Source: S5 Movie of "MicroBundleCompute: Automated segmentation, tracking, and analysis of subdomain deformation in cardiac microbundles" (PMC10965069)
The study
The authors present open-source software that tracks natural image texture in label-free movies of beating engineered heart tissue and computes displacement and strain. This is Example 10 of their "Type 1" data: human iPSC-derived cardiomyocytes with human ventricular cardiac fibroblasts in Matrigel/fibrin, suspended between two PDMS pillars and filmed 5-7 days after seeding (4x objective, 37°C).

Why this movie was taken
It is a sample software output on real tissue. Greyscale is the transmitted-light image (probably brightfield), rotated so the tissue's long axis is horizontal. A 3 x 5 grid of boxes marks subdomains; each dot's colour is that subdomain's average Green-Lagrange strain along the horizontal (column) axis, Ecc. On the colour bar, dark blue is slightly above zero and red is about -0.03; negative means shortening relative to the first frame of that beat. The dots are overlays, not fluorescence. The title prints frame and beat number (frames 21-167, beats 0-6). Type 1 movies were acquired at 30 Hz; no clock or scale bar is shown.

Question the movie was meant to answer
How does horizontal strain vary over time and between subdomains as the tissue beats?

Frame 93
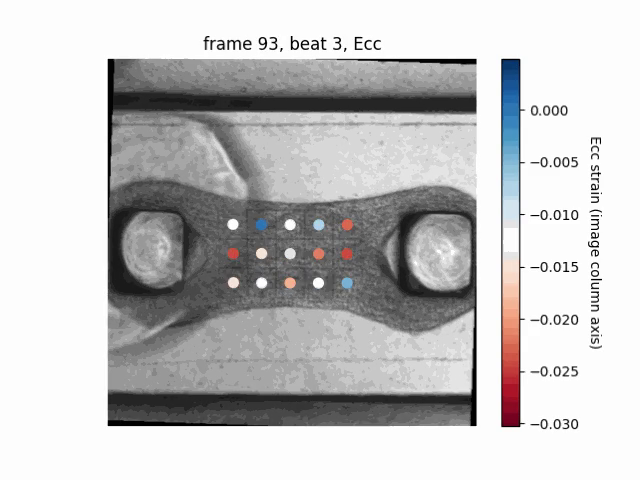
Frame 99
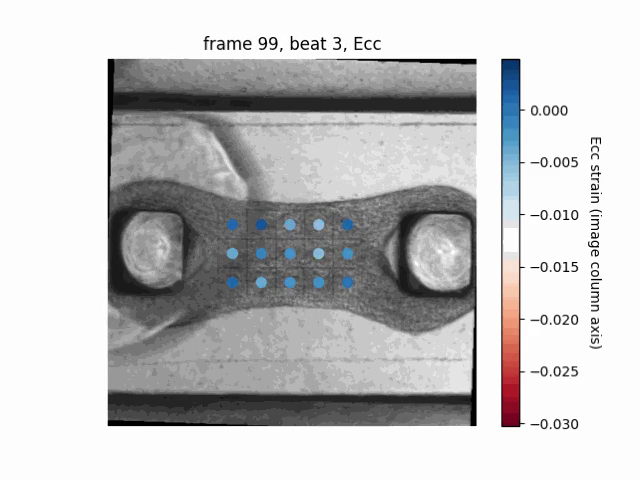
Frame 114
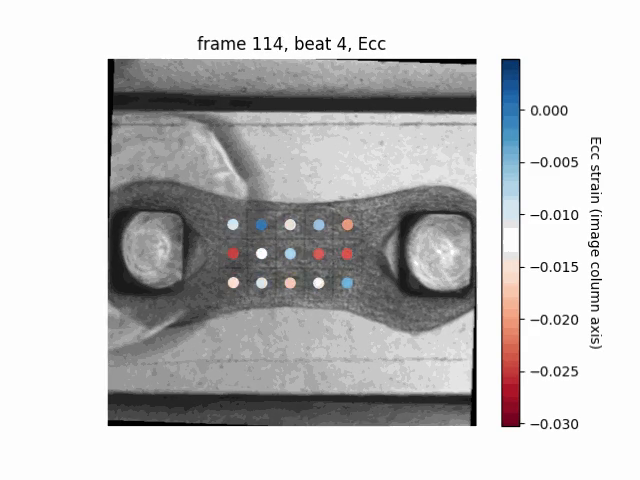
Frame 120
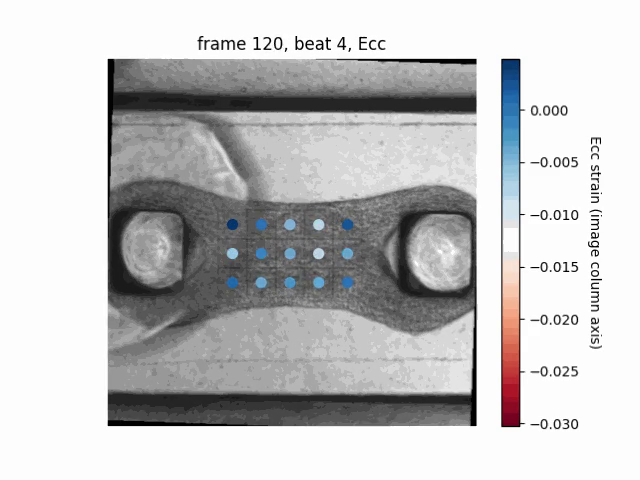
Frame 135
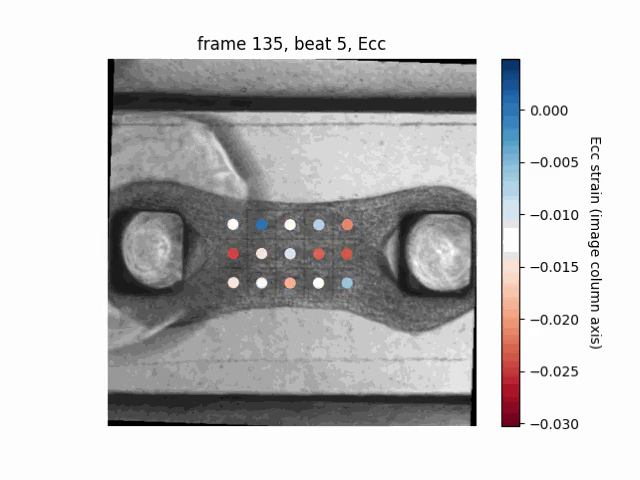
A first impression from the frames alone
The brief pre-contraction stretch may travel along the upper row, away from the first-moving pillar. Seen in frames: at onset the inner upper row lengthens by about 0.2-0.4%, but the most lengthened subdomain differs between beats. At clock 112 and 154 it is the inner subdomain nearest the first-moving pillar. At clock 133 it is farther away, and at clock 91 the two farther subdomains exceed the near one. Ordering these frames by how far the ends have already shortened gives roughly 112, 154, 133, 91, and along that order the stretch maximum moves away from the first-moving pillar. The notes report subdomains beside that pillar lengthening at clock 68-69 and three inner ones at clock 70, the same direction. Inference: small sub-frame differences in sampling phase act as a strobe, exposing a stretch pulse or late-activation front that 30 Hz cannot resolve in one beat. Strains are read from the colour bar and lie close to the noise, so confidence is modest.

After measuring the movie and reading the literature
Early-beat stretch is real; travel not shown
As this lab-grown heart tissue starts each of seven beats, part of its upper edge is briefly stretched by about 0.25% while neighbouring parts shorten, but the apparent movement of that stretch along the tissue is no better than chance and is better explained by a late-shortening patch that stays put.

What could not be tested comes first: there is no calcium or voltage signal, no faster film of this tissue and no exported strain table. Nothing here can show why a region shortens late, and a fast front cannot be excluded at 30 Hz.

The stretch itself is real. Reading the dot colours back to strain, all three inner upper-row subdomains lengthen at onset in seven of seven beats, by about 2.6, 2.5 and 2.0 parts per thousand. The authors' own plot of beat 0 shows it.

Its travel is not supported. The reader's four beats and their sub-frame order are correct, but exact permutation gives p = 0.167, and a stationary profile with noise of the measured size gives the same ordered sequence in 16-18% of simulated sets. The three omitted beats extend the phase range and have their maximum back in the centre column. Over seven beats, one of four statistics reaches p = 0.044 and the others 0.13-0.22. Greyscale flow, which agrees only moderately with the dots, shows no trend.

A standing stretch fits better. In the dots, one frame after onset, only upper-row column 2 is still lengthened, in seven of seven beats, while both sides have shortened. It lags the tissue by about two frames. Upper-row delays from right to left are -0.13, 0.75, 0.42, 1.93 and 0.14 frames: not a sweep. The stretch starts broad and narrows as neighbours begin to shorten, which looks like movement if only the maximum is noted. In a thin tissue filmed at about 65 Hz, one subdomain stretches by 2-3% and keeps the maximum through the rise in five of five beats.

Some results point the other way. Lower-row delays are ordered from right to left across columns 5 to 2, though column 1 is early. A second thin tissue has its maximum jump from right to left in four of five beats. Flow does not confirm column 2 as the exact site: two of seven beats one frame after onset. I therefore leave a travelling front about one chance in ten.

Pre-stretch of late-activated muscle by early-shortening muscle is known in dyssynchronous hearts. A true extending wave is known in frog skeletal muscle, but at 5 m/s. What remains is an ordinary, already plotted stretch in one engineered tissue; its cause, electrical delay or local weakness, is untested.

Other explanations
1. Travelling stretch pulse, or an activation front, moving from the right end (about 12%). For: items a, b and d above; four-beat order correct. Against: three of four 7-beat tests not significant, upper-row delays not ordered, flow shows no trend (rho 0.0, p = 0.52), no travel in 5 of 5 beats of Type 2 Example 3. Not excluded at 30 Hz.
2. Local mechanical weakness without delayed activation (about 10%): upper-row column 2 shortens little at peak (-6.9e-3 against -13 to -22e-3 for the rest of the row near peak). Cannot be separated from electrical delay without voltage or calcium.
3. Noise and colour quantisation as the source of the beat-to-beat change in which column is largest (likely, and compatible with the best explanation): residual SD of columns 2-4 at onset is 0.6-0.9e-3, as large as the differences between columns. Noise does not explain the stretch itself (t = 5-15; printed in Fig 6a-iii).
4. Rolling-shutter skew (about 2%): about 1 px/frame of motion could fake about 0.2% strain (inference). Against: Evolve EMCCD camera, frame-transfer by established knowledge; the stretch is localized. Not tested directly.

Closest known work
PMC10965069 (opened): same tissue; prints the onset stretch of beat 0 and the timing differences, no travel claim.
PMC4512705 (opened), nearest for mechanism: in dog and patient hearts and a model, late-activated regions are pre-stretched by early-activated shortening. Differs: whole heart with known activation times. What is left as new is only that it also appears in an engineered microbundle, and that is already plotted in the source.
PMC12143780 (opened), nearest for travel: frog sartorius at 30,000 frames/s, an extending wave at 5.35 m/s ahead of contraction. Differs: skeletal muscle, and far too fast for 30 Hz (about 18 cm per frame).
PMC13492994 (opened): same group, 670 microbundles, strain-peak asynchrony and synchrony indices; the passages read show no onset-stretch travel.
PMC6895104 (search abstract only): synchronicity and propagation in beating cardiomyocytes by image correlation.

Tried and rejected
Greyscale optical flow between the dots: upper-row onset maximum at x = 272.5 px in 6 of 7 beats (323 in one); column 4 minus column 2 against phase rho = 0.0, p = 0.52. Kept only as weak support: agreement with the dots is moderate (r = 0.35 one frame before onset, 0.54 at onset, 0.78 one frame later, 0.33 near peak), it shows larger local strains, and one frame after onset it puts the maximum in column 2 in only 2 of 7 beats. Frames before onset: maximum scattered over columns 1-5 and close to noise. Example 9: one fixed lower-row subdomain, column 4, lengthens (+5.1e-3, SD 0.1e-3), with no onset pulse in the upper row. Type 2 Example 5: lower-row maximum goes from column 6 to column 2 in 4 of 5 beats (alternates in the fifth), without passing through the shortening columns 4-5 between; read as two fixed patches, but the order is consistent and counts mildly for a right-to-left sequence. Rolling shutter considered and set aside. The 30% delay of column 2 is partly lengthened by the stretch itself.

